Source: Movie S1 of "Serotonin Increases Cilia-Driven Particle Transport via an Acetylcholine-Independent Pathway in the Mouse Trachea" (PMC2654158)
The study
The authors open freshly excised tracheae from C57/Bl6 mice, keep them submerged in buffer at 30°C, and view the inner epithelial surface from above. They add polystyrene beads, track them to measure cilia-driven particle transport, and test how serotonin and other mediators affect it.

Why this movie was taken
It is part of the basic description of the particle assay. It is a single greyscale bright-field view of the epithelial surface; the methods describe a 20× water-immersion objective. There is no fluorescent marker. The small dark dots are polystyrene beads of 4.5 µm mean diameter; the much larger dark disc is a polystyrene particle of about 20 µm. The methods give 200 images per time point, 20 ms exposure and 85 ms delay between images, but the timing of this 101-frame file is not stated. No drug treatment is stated for this movie. There is no printed clock or scale bar; the stated particle diameters give an approximate scale.

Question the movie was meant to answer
How do particles of different sizes behave over the ciliated epithelium, and does size make a difference to their movement?

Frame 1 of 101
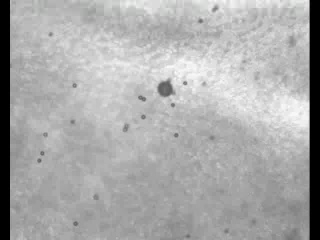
The inner lining of the mouse trachea is a mosaic of multiciliated cells and non-ciliated, mainly secretory cells. Each multiciliated cell carries many motile cilia a few micrometres long, bent by ATP-driven axonemal dyneins. From other work, their effective strokes are aligned by planar polarity and normally sweep fluid and mucus toward the larynx. Here the opened airway lies under buffer, so any mucus is probably thinned, and beads should report mainly the fluid flow just above the ciliary tips.

The experiment asks whether that flow carries a 20 µm particle as it carries 4.5 µm beads. The large sphere could span several cell surfaces and has its centre higher above the cilia; it also weighs far more, so it could sample a different part of the flow or press onto the tips.

At this moment the beads are scattered singly and in a few pairs around the large sphere, which has small projections at its rim, perhaps attached beads or debris. Some beads are sharp and others blurred, so they probably lie at different heights over an uneven surface. Individual cilia are not resolved, and one still image cannot show beating, transport or its direction; bead displacement must provide that evidence.

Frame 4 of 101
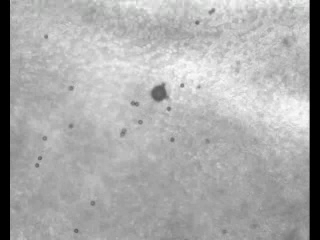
The ciliated epithelium is driving a directed flow, and that flow carries both particle sizes. The beads and the large sphere all shift the same general way while the tissue texture beneath them stays put, which argues against stage drift and against Brownian motion. The displacement comes in one step after repeated identical images, so the standstill before it is not a ciliary pause.

Using the 20 µm sphere as a scale, the sphere advances about 9–10 µm and most small beads about 5–11 µm. So far its size and weight do not noticeably slow it. Its projections travel with it in nearly the same orientation, so they are probably attached beads or debris, and the sphere hardly rolls.

Bead paths turn gradually across the field and vary in length, even among small beads. Bead height above the cilia and local differences in ciliary drive probably both contribute. One step cannot separate these from a size effect.

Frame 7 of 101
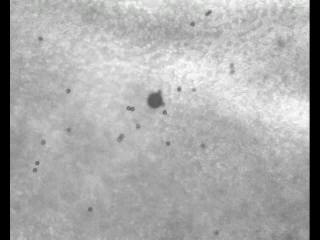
The ciliated epithelium keeps up a steady flow: in this second step nearly every particle moves about as far as before and on much the same course, which fits many unsynchronised ciliary beats averaging into continuous drive.

The 20 µm sphere now begins to lead its neighbours. It advances about 10 µm while most small beads around it cover 6–8 µm, and it closes slightly on the single bead ahead of it. Some distant small beads match its pace, so local flow still matters. Its size is clearly not slowing it. Perhaps its body reaches into faster fluid above the cilia, or its broad underside averages the push of many ciliated cells.

The projection on its trailing rim stays at the rim, although rolling without slip over this distance would turn the sphere by roughly 55–60°. The sphere is therefore being carried rather than rolled. Some beads sharpen or blur as they travel, probably because their height relative to the focal plane changes.

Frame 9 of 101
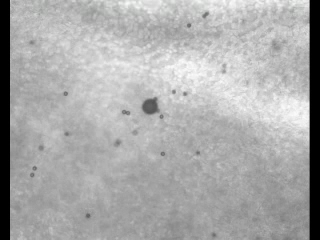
The ciliated epithelium keeps the flow running the same general way, but its speed now clearly differs from place to place, and the small beads show it best. They cover about 4–15 µm in this single step, while the 20 µm sphere covers about 10–11 µm, much as before.

The sphere still outpaces its nearest neighbours (7–9 µm) and has drawn level with the bead beside it, yet several small beads farther off go faster, including a sharply focused one at about 15 µm. This weakens my suggestion that a large body gains an advantage; size neither hinders nor clearly speeds transport so far.

Two neighbouring small beads upstream differ too, about 8 against 13 µm, so the trailing one closes the gap. Height above the cilia is a likely cause, along with patchy ciliary drive. Focus cannot settle it, since equally sharp beads move at very different speeds and the surface is uneven. The sphere's projections hold their orientation, so it is still carried without obvious rolling.

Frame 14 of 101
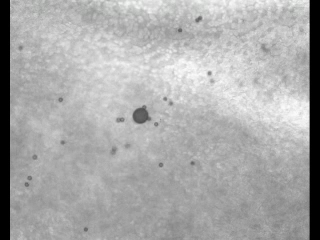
The ciliated epithelium keeps propelling both particle sizes, and over two further steps the 20 µm sphere's pace falls inside the spread of the small beads. The sphere covers about 16 µm and small beads about 8–21 µm, so differences among equal-sized beads exceed any size effect visible here. The sphere still outpaces its closest neighbours (10–12 µm) and gains on the pair ahead, but one bead just upstream covers about 21 µm while its partner covers only about 14.

The sphere's two rim projections both turn about 10° in the same sense, a slow spin in the plane of the surface. This refines my earlier statement that their orientation holds. A sideways velocity gradient is probably turning it. Rolling without slip over 16 µm would mean about 90° of rotation; projections remaining at the rim argue against that. One projection now sharpens into a bead-like ring, so it is probably an attached 4.5 µm bead.

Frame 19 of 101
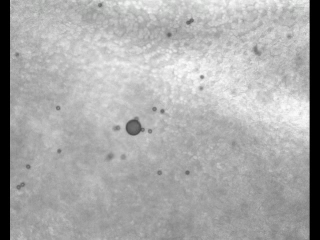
The ciliated epithelium sustains the same directed transport through two more steps, with no sign of the drive fading. The 20 µm sphere covers about 17 µm, as in the previous two steps, and small beads cover about 9–19 µm, so the sphere again lies within their range, though near its fast end. It still beats its closest neighbours (about 12 µm) and closes on the pair ahead, while a small bead just upstream slightly outpaces it at about 19 µm.

The sphere has now travelled roughly one full circumference since the start, yet both attached projections remain at its rim, strong evidence against rolling without slip. They have turned only another few degrees in the same sense, and upstream beads still move farther sideways, which supports shear-driven spin. One projection sharpens as the other blurs, so the sphere may also be tilting slightly.

New beads arrive from upstream, so the flow probably extends beyond this patch.

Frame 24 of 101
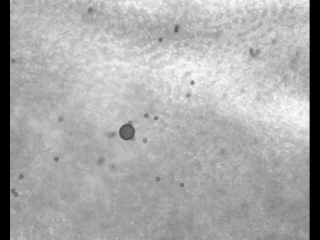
The cilia keep the fluid moving, but the 20 µm sphere has slowed while its neighbours have not. Over these two steps it covers only about 10–11 µm, against 17 µm in the previous pair, whereas nearby free beads cover about 12–14 µm and small beads overall about 9–20 µm. The sphere therefore drops from the fast end of the range to the slow end, ending its lead over its neighbours. Because the surrounding drive has not faded, the change is probably particular to the sphere: a change in height, or drag from cilia or residual mucus under its broad base.

The sharp bead at the sphere's rim shifts about 30° around it and blurs while the other projection holds its position. I should correct my earlier notes: that bead is probably loosely held or free, so it is poor evidence for spin or against rolling.

Two bead pairs elsewhere swivel markedly, and one bead veers off the common course, showing local shear and uneven flow direction above the cilia.

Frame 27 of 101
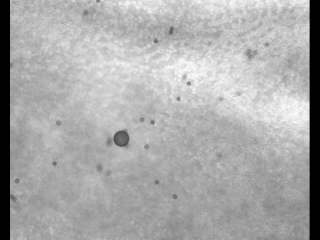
The ciliated epithelium carries the 20 µm sphere at full pace again, so its slowdown was temporary. In this single step the sphere covers about 10–11 µm, as far as it went in the two steps before, and again leads the two beads just upstream of it, which cover about 7 µm. A lasting hold by mucus or cilia is therefore unlikely; a brief contact or a change in height still fits.

Small beads range from about 4 to 17 µm, easily spanning the sphere's value. Two sharply focused beads only about 30 µm apart cover roughly 4 and 17 µm, and another pair less than 20 µm apart covers 4–5 and 13–14 µm. The fluid speed probably changes steeply with height above the cilia, with patchy ciliary drive adding to it. One bead beside the sphere drifts to the opposite side of the common course, showing a local deflection, possibly from the sphere's own disturbance. Where a particle sits thus still appears to matter more than its size.

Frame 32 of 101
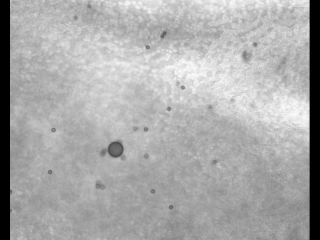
The ciliated epithelium keeps the transport steady. Over two steps the 20 µm sphere covers about 15 µm, close to the 16–17 µm it managed before its slowdown, so whatever held it back has left no clear lasting effect. It lies above most single small beads (about 7–23 µm, typically 12) and still slightly outpaces the beads just behind it (12–14 µm).

Two blurred small beads ahead of it go faster, about 19 and 23 µm, and converge on each other, while a blurred, cluster-like object elsewhere advances only 6 µm although it is smaller than the sphere. Bulk therefore does not set speed here: height above the ciliary tips and local drive probably do, and the cluster may also be dragging on cilia or residual mucus.

The small beads just leading the sphere keep station with it at about 15 µm, either attached or sharing its flow. The rim projection on the upstream side holds its bearing, again without sign of rolling, but another emerges farther from the rim, suggesting slight tilt or a loosely held bead.

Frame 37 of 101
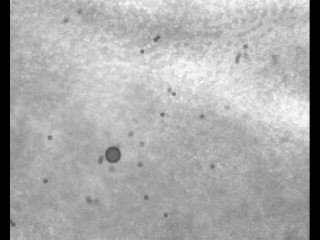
The cilia keep driving the fluid, but the 20 µm sphere slows again, more strongly than before. It covers about 5 µm in the first step and only 2–3 µm in the second, while small beads cover about 7–22 µm over both. It is now level with the slowest small bead, a blurred one far upstream. A general drop in ciliary beating is unlikely, since the typical small bead still covers about 11 µm.

Local flow may contribute: the two small beads just leading the sphere, now resolved separately, also slow, from about 15 to 9 µm, and small beads crossed nearly this spot earlier at only 4–6 µm per step. The sphere falls below even that, so intermittent contact remains plausible: its weight or broad base may press onto ciliary tips or residual mucus. Size may therefore matter through occasional snagging.

The small bead just upstream covers about 19 µm, blurring as it speeds up, probably through a change in height. The blurred bead at the sphere's rim slides past it by a similar distance, so it was not firmly attached. Only the upstream projection keeps its bearing.

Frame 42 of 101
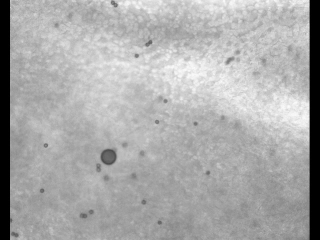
The cilia keep driving the fluid, and the 20 µm sphere is still held back, though it begins to pick up. It advances only about 2 µm in the first step, then 4–5 µm in the second, while most small beads cover 9–16 µm over both. One sharp small bead covers only about 7 µm, close to the sphere's 6, so slow transport is not unique to large particles.

The fluid around the sphere is moving: an upstream bead gains on it at about 14 µm, and a bead in a loose group farther downstream covers about 20. The pair just ahead pulls away, but at only 9 µm, still well below its earlier pace. Flow is therefore probably weak in this patch, yet not weak enough to explain the whole delay. In the second step the sphere also veers about 45° from its neighbours' course. A freely suspended body should roughly follow the surrounding flow, so this fits partial contact with ciliary tips or residual mucus, which would add an uneven drag or push from beneath. The upstream projection keeps its bearing, giving no sign of rolling.

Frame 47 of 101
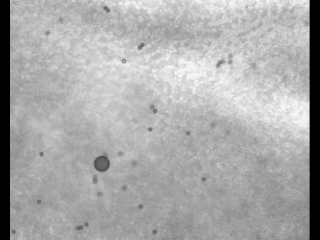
The ciliated epithelium is carrying the 20 µm sphere along again, so this longer hold-up was also temporary. The sphere covers about 6 µm in each of the two steps, some 12 µm in all, back inside the small-bead range of about 7–22 µm. It no longer leads: its nearest neighbours cover about 13–16 µm, and the pair ahead keeps pulling away. Partial drag from ciliary tips or residual mucus probably persists, although a somewhat lower position in slower fluid would fit too.

The sphere sidesteps about 35° from its closest neighbour's course in the first step, then falls back in line in the second. Two small beads nearby also swerve and at different steps, so I should soften my earlier argument: a sideways veer can reflect brief local flow fluctuations and does not by itself show contact.

The upstream projection moves roughly 15° around the rim, meaning slight in-plane turning or a loosely held bead; it gives no sign of rolling.

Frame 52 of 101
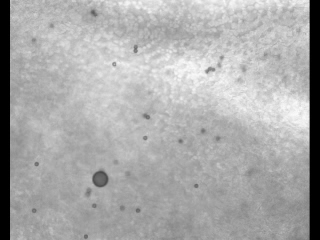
The cilia now carry the 20 µm sphere at full pace again. It covers about 9–10 µm in each of two steps, some 19 µm in all, against 12 µm over the previous pair, so the hold-up has released without lasting effect. The sphere outruns its two nearest upstream beads (about 12 and 16 µm), and the pair ahead, at about 18 µm, no longer pulls away. Any drag from ciliary tips or residual mucus that I suspected last time has evidently become minor.

Small beads span about 6–25 µm, and both extremes lie downstream of the sphere: a slightly blurred bead covers about 25 µm and draws level with a sharp one that covers only 6 µm, 20 µm to its side. Height above the cilia and patchy drive probably explain this difference, which exceeds any size effect here.

The sphere's course runs about 25–30° off its slower neighbours' but matches the fast bead's, so local flow can steer it without contact. Its rim projection shifts slightly farther around, again without rolling.

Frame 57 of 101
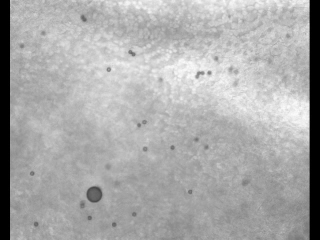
The cilia keep the 20 µm sphere moving at full pace: it covers about 10–11 µm in each of two steps, some 21 µm in all. It nears the fast end of the small-bead range (about 7–24 µm), and it now gains slightly on the pair ahead (about 18 µm). The hold-up therefore remains fully released, again without a lasting size penalty.

The fast and slow beads downstream keep their contrast: the slightly blurred one covers about 24 µm again and passes the sharp one, which covers only 7 µm. Because the fast bead keeps its speed across some 50 µm of epithelium, a position in faster fluid, probably at another height, explains it better than one strong ciliary patch. A weak patch could still slow the other bead.

The sphere's course matches the beads just ahead but runs 25–35° off its upstream neighbours', so the flow itself probably curves here. The projection remains at its rim, still without obvious rolling. Upstream, one pair separates and another swivels, showing continued local shear.

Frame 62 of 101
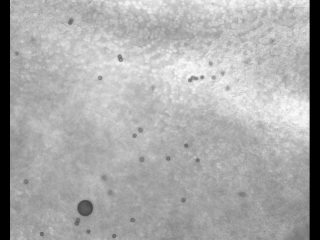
The cilia sustain the drive, and the 20 µm sphere stays at full pace, covering about 10–11 µm in each of two steps. Its total of 21 µm lies near the fast end of the small-bead range (about 8–24 µm). It gains on the two blurred beads behind it (14–15 µm), while the pair ahead keeps pace at about 22 µm, so size still carries no visible penalty.

The bead that overtook the slow, sharp one now appears to cover only 14 µm, so its fast position did not last. A change of height, weaker ciliary drive or both could explain this.

Courses now converge downstream: a small bead there moves sideways against the sphere's drift, their paths differing by some 60°. Stroke direction probably varies locally, or the flow recirculates. Upstream, one pair separates and a bent three-bead cluster straightens, consistent with shear.

The sphere's rim projection, already faint, is no longer discernible, so rolling or tilting cannot be judged here.

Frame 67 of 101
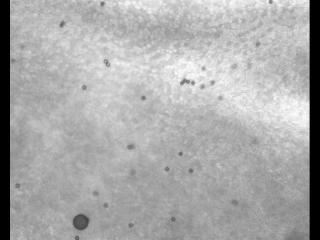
The cilia maintain the drive, and the 20 µm sphere stays at full pace, covering about 18 µm over two similar steps. That is somewhat above the typical small bead (15 µm, range about 7–26) but ordinary for its surroundings: the pair ahead pulls slightly away, and a blurred bead upstream gains on the sphere at about 22 µm while its neighbour makes only 16. The sphere neither leads nor lags the flow around it.

This interval gives the clearest support yet for an effect of height. Upstream, a blurring bead covers about 23 µm and catches a sharp one covering only about 15 µm, until their centres appear about 3 µm apart. Solid 4.5 µm beads cannot be that close side by side, so they lie at different heights over the same cells. The faster is probably the upper one, carried in quicker fluid, though focus alone does not show which is higher.

Patchy drive may still contribute: both the fastest and slowest beads here look fairly sharp, at well-separated sites.

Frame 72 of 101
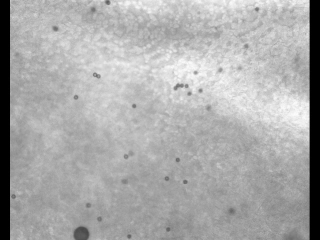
The ciliated epithelium keeps up its drive, and the 20 µm sphere still moves at an ordinary small-bead pace as it leaves the field. It covers about 16 µm over two similar steps, mid-range for small beads (about 9–21 µm). The two beads behind it gain slightly at 17–19 µm on courses about 25–35° from its own, so local flow direction still varies over tens of micrometres.

The stacked beads force a correction: the blurred one that had caught its sharp partner now lags, covering about 9 against 13 µm, and their centres separate to about 8 µm. Its advantage was temporary, so I cannot tell which bead lay higher. A change in height, local flow fluctuation or interaction as they met could explain the reversal.

A bead chain upstream advances about 9–11 µm while free beads behind it cover 18–19 µm and close in. The chain may sit lower or touch cilia, but individual beads elsewhere are equally slow.

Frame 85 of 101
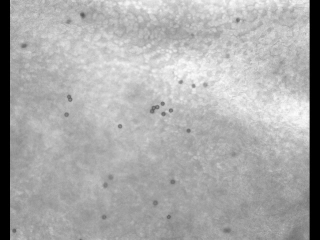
The cilia keep the fluid moving after the 20 µm sphere has left the field, so only the small beads and their aggregates can now test the role of size. Over five steps the small beads cover about 22–50 µm, or 4–10 µm per step on average. The sphere's usual full pace of about 8–11 µm per step sits at the fast end of that range, while its hold-ups fell below it.

I should correct my last reading of the bead chain: it now covers about 42 µm, level with its free neighbours (40–44 µm), so its slowness was temporary. Three of its beads stay in contact while the chain bends, but the fourth closes up and separates again, so it was not firmly bound. A touching pair covers about 43 µm and closes on a single bead that covers only 24 µm, so aggregation itself does not slow transport.

That pair swivels by a few tens of degrees, mostly in one step, and three upstream beads converge as the rear ones travel faster. Both fit local velocity gradients above the cilia, from height or patchy drive.

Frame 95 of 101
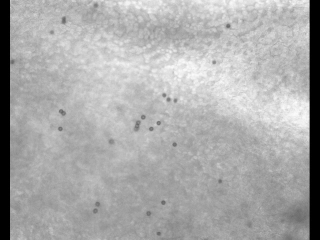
The cilia still drive fluid across the whole field, and aggregated beads remain as mobile as single ones. Over four steps the small beads cover about 14–41 µm. The three-bead chain advances about 30 µm and outpaces two single beads beside it (21–23 µm), while the touching pair, at about 19 µm, now only matches its single neighbour, so the pair's earlier lead came from local conditions.

The chain turns about 35° while its leading bead blurs, so it is probably tilting as well as swivelling in sheared fluid. The fourth bead touches it and parts again, showing no lasting adhesion.

Upstream, the rear beads of a trio cover about 34 and 41 µm against 24 for the leader, halving the group's spread to about 15 µm. The flow therefore slows locally or the beads ride at different heights; focus cannot separate these.

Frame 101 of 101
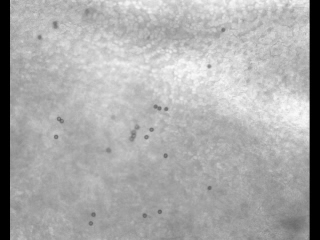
The cilia carry the beads right to the end of the movie. Over two steps the small beads cover about 5–17 µm, typically 12, with no abrupt stop. Many earlier pairs of steps gave the same typical advance, so there is no sign of fading ciliary drive, although different beads now sit over different cells.

The spread still looks local. One sharp bead covers only about 5 µm while an equally sharp neighbour 20 µm away covers 12. The chain advances about 13 µm against 11–12 for the singles beside it. The chain and its unattached companion both blur further, probably changing height together or drifting over a sloping surface. The trio's rear bead (17 versus 15 µm) closes up until it nearly touches the next.

Across the movie, the 20 µm sphere at full pace ran toward the fast end of the 4.5 µm beads' range, and its hold-ups brought its average back to about theirs, so size made no consistent difference. The hold-ups were temporary and their cause is unproven. One sphere cannot rule out a modest size effect, and absolute speed needs the missing frame timing.

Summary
Multiciliated cells lining the mouse trachea bend their cilia with axonemal dyneins. Known planar alignment of their strokes toward the larynx (PMC8008965) turns many small beats into directed flow. Individual cilia are not resolved here, so the particles serve as flow tracers over stationary tissue. File timing is unknown, so I give frame numbers; each image is held for two or three frames.

From frame 1 to frame 101 the epithelium carries particles on one general, gently curving course, with no field-wide pause. Small beads commonly advance 4–12 µm per image step, typically about 6, with neighbours often differing severalfold. The 20 µm sphere travels about 61 µm by frame 19, usually 7–11 µm per step. It slows briefly around frame 24 and more strongly at frames 34–42, while most beads keep moving. It recovers through frame 47, runs at full pace from frames 52 to 67, and is leaving the field at frame 72. Small beads and aggregates continue to the end, with no clear loss of ciliary drive. If successive images are the 85–105 ms apart that the methods suggest, the typical bead moves at roughly 60–75 µm/s, plausible beside about 47 µm/s reported for wild-type mouse trachea (PMC8008965).

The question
Both sizes are carried in the same general direction, and size makes no consistent difference to speed. The movie answers this only partly. At full pace the sphere runs toward the fast end of the small-bead range: about 17 µm against 9–19 µm at frame 19, 20 against 8–23 at frame 62, and 18 against 7–26 at frame 67, each over two steps. Including its hold-ups, it averages about 7.6 µm per step, against about 7 for small beads over the same places. At frame 37 it was as slow as the slowest small bead. Bead chains and pairs (frames 85–101) also kept up with singles. One sphere cannot exclude a modest size effect, and particle height is unmeasured. In pig airway with its mucus layer, 102 µm particles do move more slowly than 6 µm ones (PMC13345036), so the result here may hold only for this size range and for thinned mucus.

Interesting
1. Equal beads move at very different speeds close together: about 4 and 17 µm in one step, only 30 µm apart (frame 27). I am confident of the difference, less of its cause: steep flow gradients with height, or patchy ciliation. Three-dimensional tracking followed by staining cilia in the same field would separate them.

2. The sphere nearly stalls and recovers (frames 34–47). Small beads crossing the same spot before and after (frames 12–22 and 47–54) made 4–6 µm per step, and the pair just ahead slowed with the sphere, so flow there is probably slow. The sphere fell to about 2 µm, however, so contact with ciliary tips or residual mucus may add to it; in this paper's other movie, mucus carries beads as clumps. Many spheres of different density and mucus labelling would test this.

3. Courses curve, and two paths differ by about 60° at frame 62. Stroke direction may vary between cell groups, or the opened trachea's shape may recirculate fluid. I am confident of the curvature but cannot choose between these. High-speed imaging of cilia, basal-foot orientation maps and flow measurements at several heights could decide.

